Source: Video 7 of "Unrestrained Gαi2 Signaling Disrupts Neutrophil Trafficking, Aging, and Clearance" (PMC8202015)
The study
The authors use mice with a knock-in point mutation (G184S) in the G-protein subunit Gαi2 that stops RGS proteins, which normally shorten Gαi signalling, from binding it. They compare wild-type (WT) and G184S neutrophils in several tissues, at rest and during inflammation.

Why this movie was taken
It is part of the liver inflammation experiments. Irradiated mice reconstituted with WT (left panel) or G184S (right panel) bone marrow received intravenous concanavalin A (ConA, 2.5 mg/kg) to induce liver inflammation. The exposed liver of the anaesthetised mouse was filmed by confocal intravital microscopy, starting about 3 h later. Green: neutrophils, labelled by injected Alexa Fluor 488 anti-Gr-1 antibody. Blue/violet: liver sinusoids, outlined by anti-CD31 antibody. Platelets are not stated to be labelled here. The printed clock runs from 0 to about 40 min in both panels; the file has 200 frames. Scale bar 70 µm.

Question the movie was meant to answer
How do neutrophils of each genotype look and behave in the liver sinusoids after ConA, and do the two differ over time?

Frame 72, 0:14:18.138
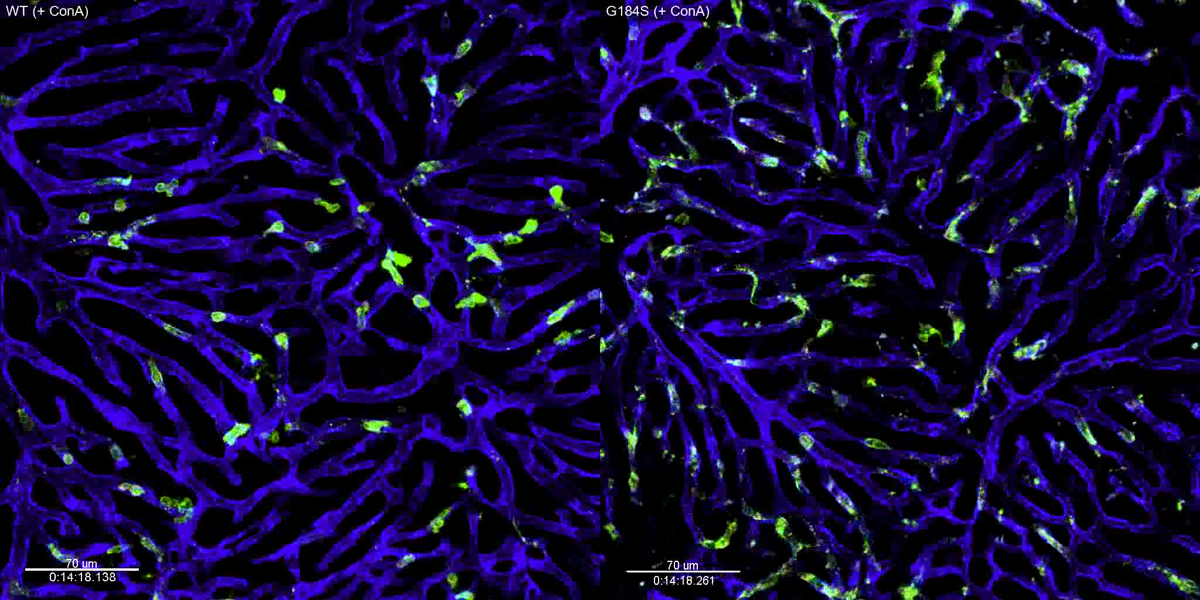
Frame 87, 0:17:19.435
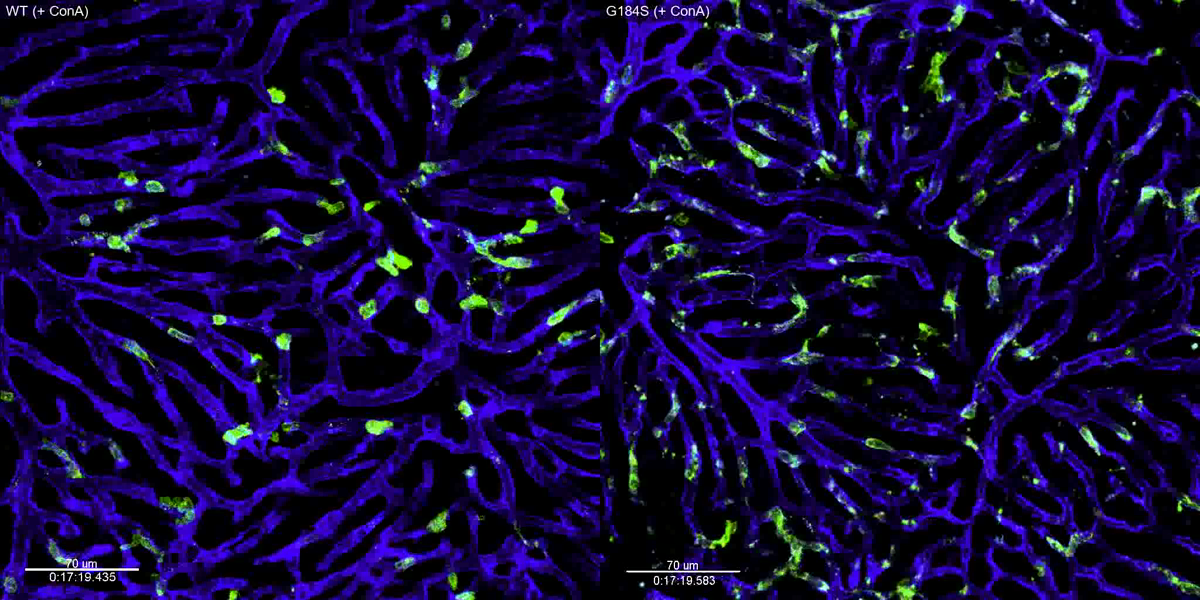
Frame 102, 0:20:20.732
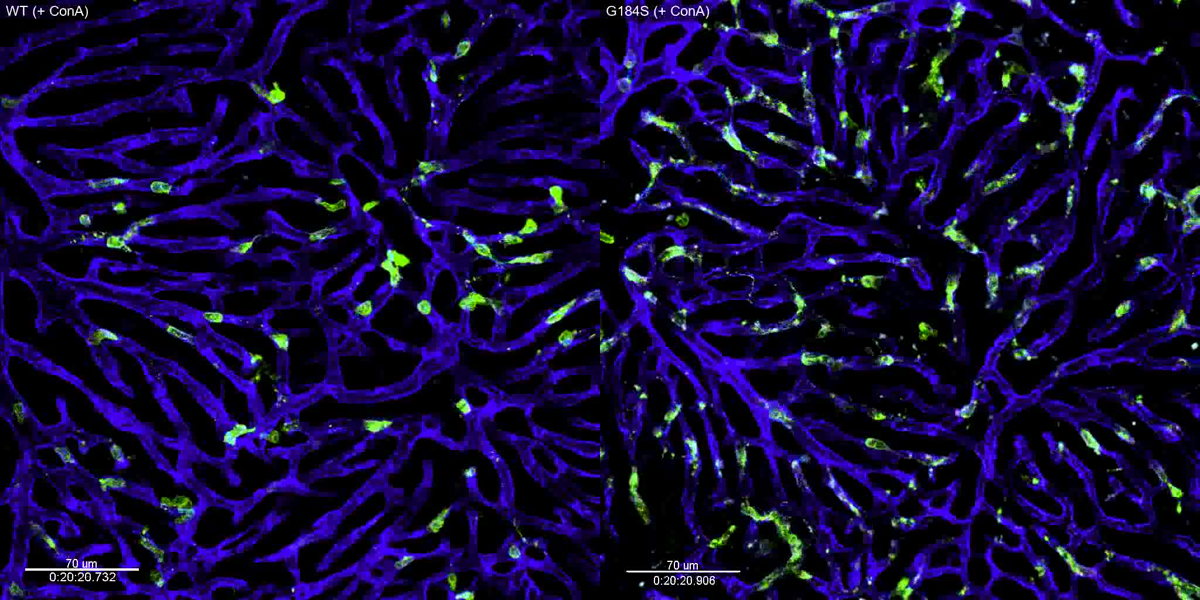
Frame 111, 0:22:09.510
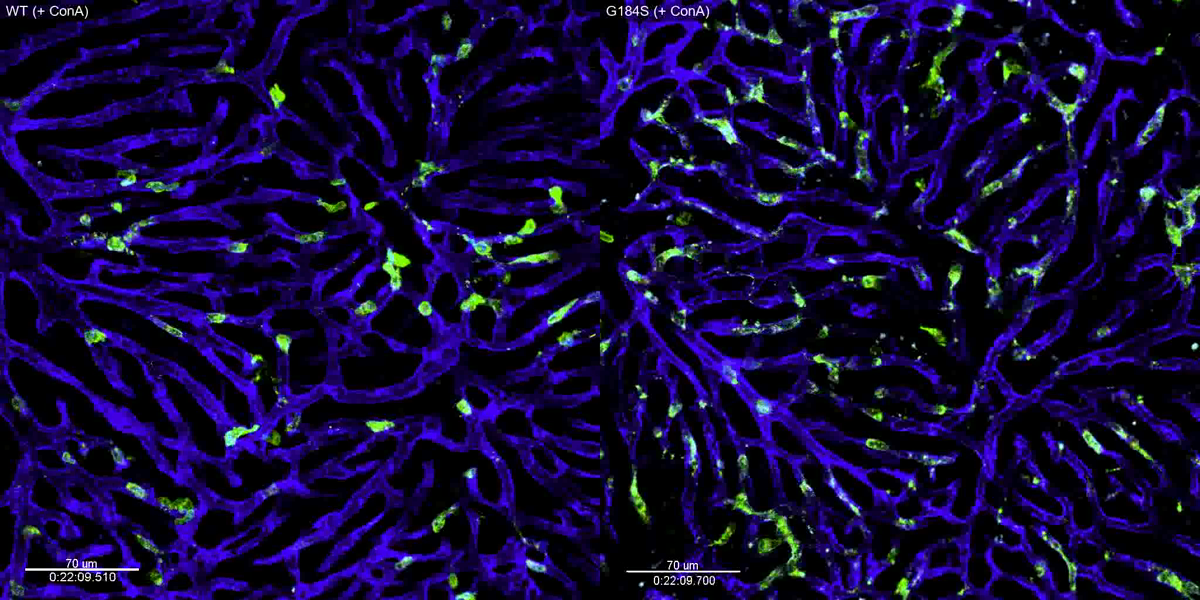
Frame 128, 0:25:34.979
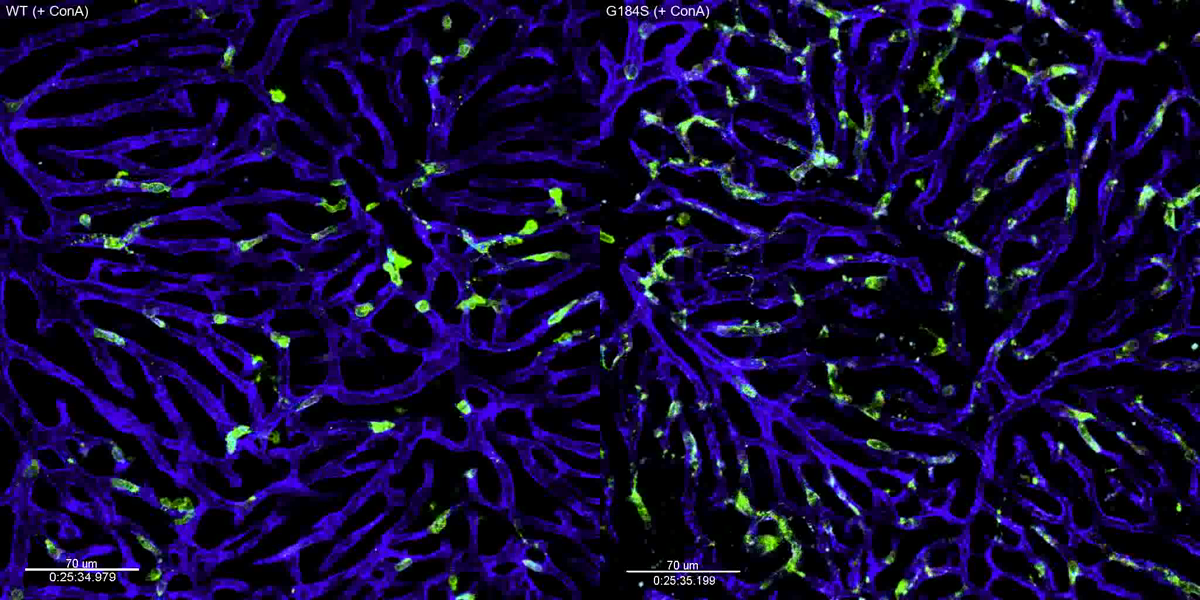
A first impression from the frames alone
A neutrophil leaves a hooked strand that later looks beaded, resembling a retraction fibre or migrasome trail. Seen: a Gr-1-labelled cell is drawn to a thin curved strand through the cross-connection (frames 69-91). Its body leaves by about frame 102, but a fine hook stays at the crossing for many minutes and looks increasingly like a row of dots (frames 97-137). Known: migrating cells, including neutrophils, can leave retraction fibres and vesicles behind a rear that stays attached. Inference: late rear release during prolonged Gαi2 signalling could shed Gr-1-bearing membrane in the sinusoid. Such shedding could supply some of the small specks in this field, which would then be traces of passage and not free antibody or dead-cell debris. A genotype effect is unproven.

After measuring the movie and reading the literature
A crawling neutrophil leaves a strand behind
In one inflamed mouse liver, one crawling neutrophil stretched a thin tail around a vessel corner and moved on, and the strand stayed in place for about 11 minutes; whether it broke into beads is suggested but not settled.

First, what could not be tested. There is one strand in one G184S field. No membrane marker, tetraspanin-4, DNA stain or z-stack exists, so neither a migrasome nor a cause can be established, and a genotype effect cannot be judged from one event.

What is seen is clear. A crawling neutrophil must release its rear as it advances. This cell enters a short cross-connection around frames 64-71, turns left into the upper sinusoid and pulls an ever thinner tail around the corner. Its bright body leaves the measured region by frame 90-92, earlier than the first reader's 102; the instant of separation was not caught. A bent strand about 32 µm long remains until about frame 145, some 11 minutes, when another neutrophil crawls over it.

The video is heavily compressed, but the strand is redrawn at five successive refreshes in the same place, with profiles correlated at 0.64-0.76 against nulls near 0.2. It is brighter than CD31 alone can be, so it carries Gr-1 label.

Beading is weaker. Gaps grow from 8% to 39% of the strand across four blocks, yet they fall back to 26% at the refresh frame 145, much of the rise is a step at refresh 109, and the path was traced on frame 97, which favours the first block. The finer profile shows no increase in bright points, about seven of which existed while the tail was attached; a coarser one rose from three to five. Breakup in place is therefore suggestive only.

The best explanation is a rear that stayed attached, thinned and was shed. Video 9 shows a G184S neutrophil whose tether snaps and leaves a fragment, as its legend says. There the end piece stays and the thin link is lost, so a long persistent strand appears in none of the four other movies opened, in the frames viewed. Figure 6B plots more elongations and fragments in G184S, with their cause left open.

The genotype reading is untested. Two crude remnant counts point opposite ways, and the detector misses most of the known strand. In Video 8 a WT neutrophil probably sheds a tail piece too. Anti-CD31 was present throughout, and CD31 influences tail release.

Detached uropod trails and vesicle release by crawling neutrophils in liver sinusoids are known. What remains is one well-timed example and the untested idea that some counted fragments are footprints of living cells.

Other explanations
1. Codec residue: about 0.02 for the strand, refuted by refresh redraw and correlations; for the gapping time course it remains a serious rival, because of the step at frame 109. 2. Still attached to a cell that moved left out of the box, or thin part of a second out-of-focus cell: about 0.09. Against: from about frame 97 no continuous line is seen leading left from the strand's left end, and it stays still for about 11 min; no z-stack. 3. NET strand: about 0.04. The authors call a punctate Gr-1 pattern in Video 9 right netosis. Against: here the cell crawled on and the strand arose as its tail; no DNA stain. 4. Antibody or antigen deposited on the wall: about 0.05, not fully excluded. 5. Genotype-caused late release: untested. For: Figure 6B counts more elongations and fragments in G184S, and one crude count favoured G184S. Against: a second crude count did not, and Video 8 has a probable WT piece. 6. Delayed release through anti-CD31 or anti-Gr-1 antibody: open. CD31 loss lengthens uropods, and Videos 7-9 all use anti-CD31.

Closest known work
Nearest, both opened. PMC8202015 (source): same genotype, organ and insult, with a crawling neutrophil that elongates and breaks off a fragment. PMC10897202: intravital imaging of mouse liver sinusoids; polarized neutrophils release vesicles while rolling and crawling, most of them attached to endothelium; LPS, not ConA. Left as new: one long strand around a corner, timed at about 11 min, with suggestive gapping. Also opened: PMC7806483, stimulated neutrophils elongate uropods that detach as trails in vitro; it cites Hyun 2012 and Lim 2015 for the in vivo cases, which I did not open. PMC10431918, uropod elongation and delayed detachment governed by CD31, in extravasation. Seen only as search openings: PMC9023195 and PMC9786993, migrasomes on retraction fibres.

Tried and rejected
Genotype comparison of persistent thin objects in recently vacated area; two versions disagree. A check: WT 113 objects against a shift null of 57.6, G184S 396 against 167.4; after subtraction and division by vacated area this is about 2.1 times higher in G184S (threshold 80) and about 1.4 times at threshold 100. A check: thin label covers 5.4% of vacated area in WT and 4.8% in G184S, and the ratio to never-visited vessel is 4.8 in WT and 2.3 in G184S, the opposite direction. The detector sees the hook (30-57 px at frames 73-109, fading to 16 by 157), but its vacated-area mask catches little of it (0 px at frames 109-157), and its top hits are often dim resident cells, so it fails its positive control and supports neither reading. One field per genotype. An increase in bead number was found on the coarse profile and not on the finer one, and is not claimed. Possible earlier dots on the upper sinusoid after a previous cell (frames 25-49) were not quantified. A search for the ENDS paper did not return it.

